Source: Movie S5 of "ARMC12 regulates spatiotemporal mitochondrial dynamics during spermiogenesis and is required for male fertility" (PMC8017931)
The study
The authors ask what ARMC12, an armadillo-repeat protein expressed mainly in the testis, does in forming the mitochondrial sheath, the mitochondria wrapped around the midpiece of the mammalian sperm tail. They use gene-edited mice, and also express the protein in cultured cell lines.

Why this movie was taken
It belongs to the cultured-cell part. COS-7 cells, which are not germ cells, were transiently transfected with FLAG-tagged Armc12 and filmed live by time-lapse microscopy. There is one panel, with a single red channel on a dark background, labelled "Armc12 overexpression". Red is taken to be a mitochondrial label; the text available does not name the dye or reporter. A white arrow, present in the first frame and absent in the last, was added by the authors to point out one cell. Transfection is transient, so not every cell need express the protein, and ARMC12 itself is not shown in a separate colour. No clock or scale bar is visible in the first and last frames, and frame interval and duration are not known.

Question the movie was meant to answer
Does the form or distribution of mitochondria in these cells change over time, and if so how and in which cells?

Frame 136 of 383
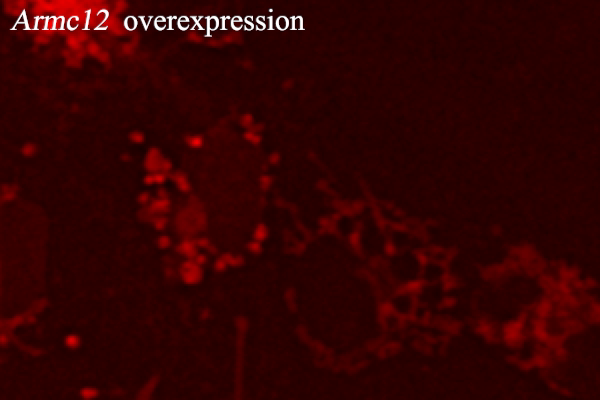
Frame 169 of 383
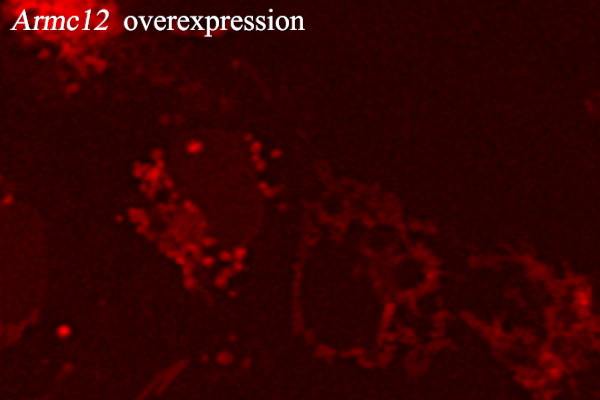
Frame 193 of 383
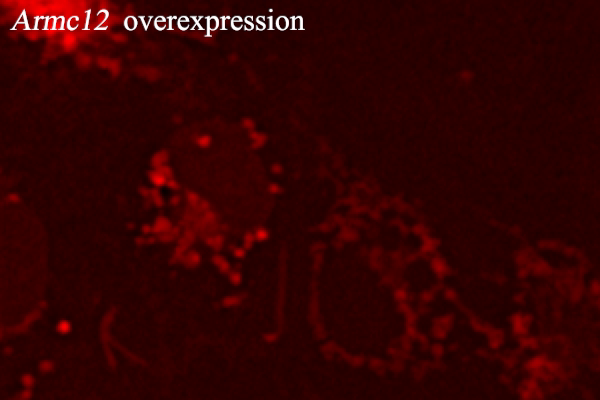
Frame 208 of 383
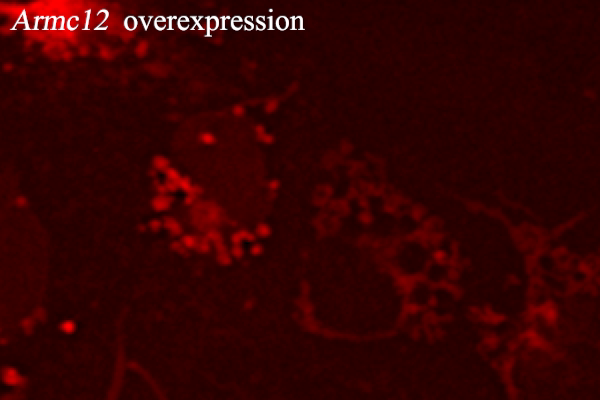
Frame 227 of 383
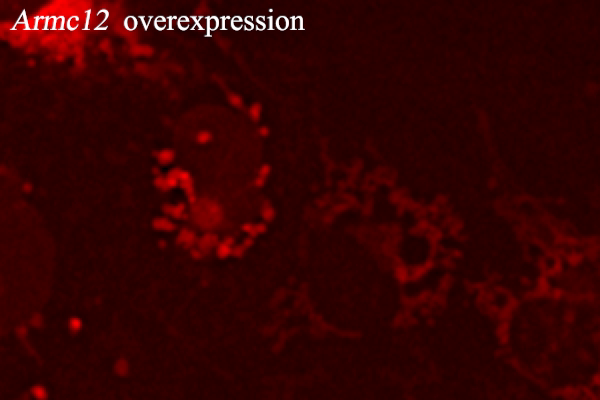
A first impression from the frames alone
A single bright bead stays over or inside the nuclear outline for most of the film and is finally joined by the rim bead. Seen: a compact bead at the upper nuclear edge comes to lie inside the hazy nuclear outline by about 164 and remains there, bright and compact, while the other mitochondria rearrange; the rim bead closes on it and the two form a waisted body at 371-383. The notes call these 'two upper beads' but do not ask why one sits over the nucleus for so long. Inference: it may be a mitochondrion held in a nuclear groove or tethered to the nuclear envelope, or a non-mitochondrial labelled body such as a lysosome or dye aggregate. Its long residence shows that not every organelle is drawn to the cluster.

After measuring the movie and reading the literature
Nucleus slides across a nearly still mitochondrial bead
In one cell taken to be making ARMC12, one bead, probably a mitochondrion, overlaps the nucleus in the image for about two and a half hours, mostly because the nucleus shifts across a bead that moves little, which argues against the bead being fixed rigidly to the nucleus.

The observation holds for one bead in one cell of one movie. Three things cannot be tested: depth (no z-stack), contact with the nuclear envelope (no marker) and stage drift (no fixed landmark). One measurement went against my reading: the bead still shares part of the nucleus's steps (correlation 0.51 in x, 0.26 in y) after an imperfect jitter subtraction.

The 383 frames hold 80 distinct images at 3-min intervals. The bead was tracked in all 62 holds from frame 88 to the end and lies inside the nuclear outline for about 147 minutes. Its width matches other isolated beads and its brightness is steady, so it is not a focus or saturation artefact.

It is probably a mitochondrion. It is traceable to labelled pieces on the upper-left nuclear rim, the dye is MitoTracker Red FM, and fixed ARMC12-positive cells show TOM20-positive beads of this form. No second marker was filmed.

The first reader suggested a nuclear groove or tether. A rigid one predicts that bead and nucleus move together. In the image the bead wanders 7.5 px RMS and the nuclear centroid 20.9 px; from the centroid the bead wanders 15.9 px. Four mask settings agree. Allowing for changes in nuclear size does not remove this: the bead goes from 0.21 to 0.54 of the nuclear width. As a control for the measurement, the rim bead's height follows the upper nuclear edge (r=0.88), while this bead's does not (r=-0.38). The bead's bearing also changes opposite to the nuclear long axis, though that turn may be reshaping. A rigid link is therefore unlikely. A loose or sliding contact is not excluded: displacements are 20-45% coupled.

At the end one meeting of two bodies is seen. Separation falls from 46.5 to 15.0 px and the dip fills from 0.18 to 0.79 of the bead's brightness. They abut; adhesion and fusion are untested. The bead stays 72-85 px from the cluster in the sampled holds, so this bead at least does not join it.

The paper reports only aggregation in Movie S5; Fig. 4, Fig. S6 and Fig. S7 do not address this bead. The nearest opened paper shows nuclei moving within glioma cells. What remains new is one measured example, with cause and any ARMC12 role untested. Most likely it is overlap in projection during nuclear repositioning (about 65%), of modest interest.

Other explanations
1. Rigid tether or fixed groove: about 7%. For: 147-min residence, some coupling. Against: fractional x 0.21 to 0.54; bearing opposite to long axis. Turning may be a change of shape, so the rotation test alone is weak.

2. Loose drag or a contact that slides or re-forms on the envelope: about 23%. For: displacement slopes 0.36-0.47 (x), 0.18-0.24 (y), step coupling not removed by jitter subtraction. Against: upper-edge correlation -0.38; no contact marker. Not excluded.

3. Truly intranuclear: under 3%. Confocal alone cannot decide even in PMC7140638. Remaining few percent: other.

Separate question, identity: lysosome or dye aggregate about 15%. For: one label only. Against: rim chain, width, brightness.

Cortical or substrate anchoring is a sub-case of the leading reading; stillness alone cannot show it.

Display artefact: rejected for the bead; the 383 frames are only 80 time points.

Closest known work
Nearest, opened: PMC3972233, nuclei of glioma cells move within the cell, by dynein and microtubules in C6; its reference list includes dynein-driven nuclear rotation in fibroblasts. Same: nuclear movement within a cell. Differs: no mitochondrial bead tracked in the passages read. Left as new: only this one measured example of a nucleus passing a stray bead in a COS-7 cell.

PMC8017931 (opened): source, same cells; aggregation only.

PMC7140638 (opened): mitochondria in about 1% of rat cardiomyocyte nuclei by EM; fixed tissue, different cell.

PMC13419819 (opened): stress-induced mitochondria-nucleus contacts and tether proteins, perinuclear clustering; bears on rival 2. It expects pore-based contacts to be transient.

PMC8548916 (abstract only): yeast Cnm1 nucleus-mitochondria tether.

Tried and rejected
Stage-jitter correction: registration of the right, left and top-left cells recovers a synthetic shift exactly, but the three regions barely agree with each other (pair correlations -0.05 to 0.28), so they measure cell motion and are no fiducial. Applied anyway, it raises bead RMS to 10.7 and nucleus to 24.5 px: order kept, margin smaller. An earlier right-cell reference drifted 79 px upward and was dropped.

Free elliptical fits gave absurd widths; replaced by circular fits. The hazy-body tracker jumped between objects (RMS 22 px) and was not used. Rim-bead points at holds 53-54 are tracking jumps and were excluded; over holds 55-79 the rim bead's total spread is larger from the nuclear centroid (22.7) than in the image (13.4 px), so it slides along the rim, and only its vertical following of the edge serves as the control. Wrong-sense rotation gave 11.8 px, not used. Mask depth called the bead mostly outside until hold 36 because the mask was clipped; images and edge profile were used.

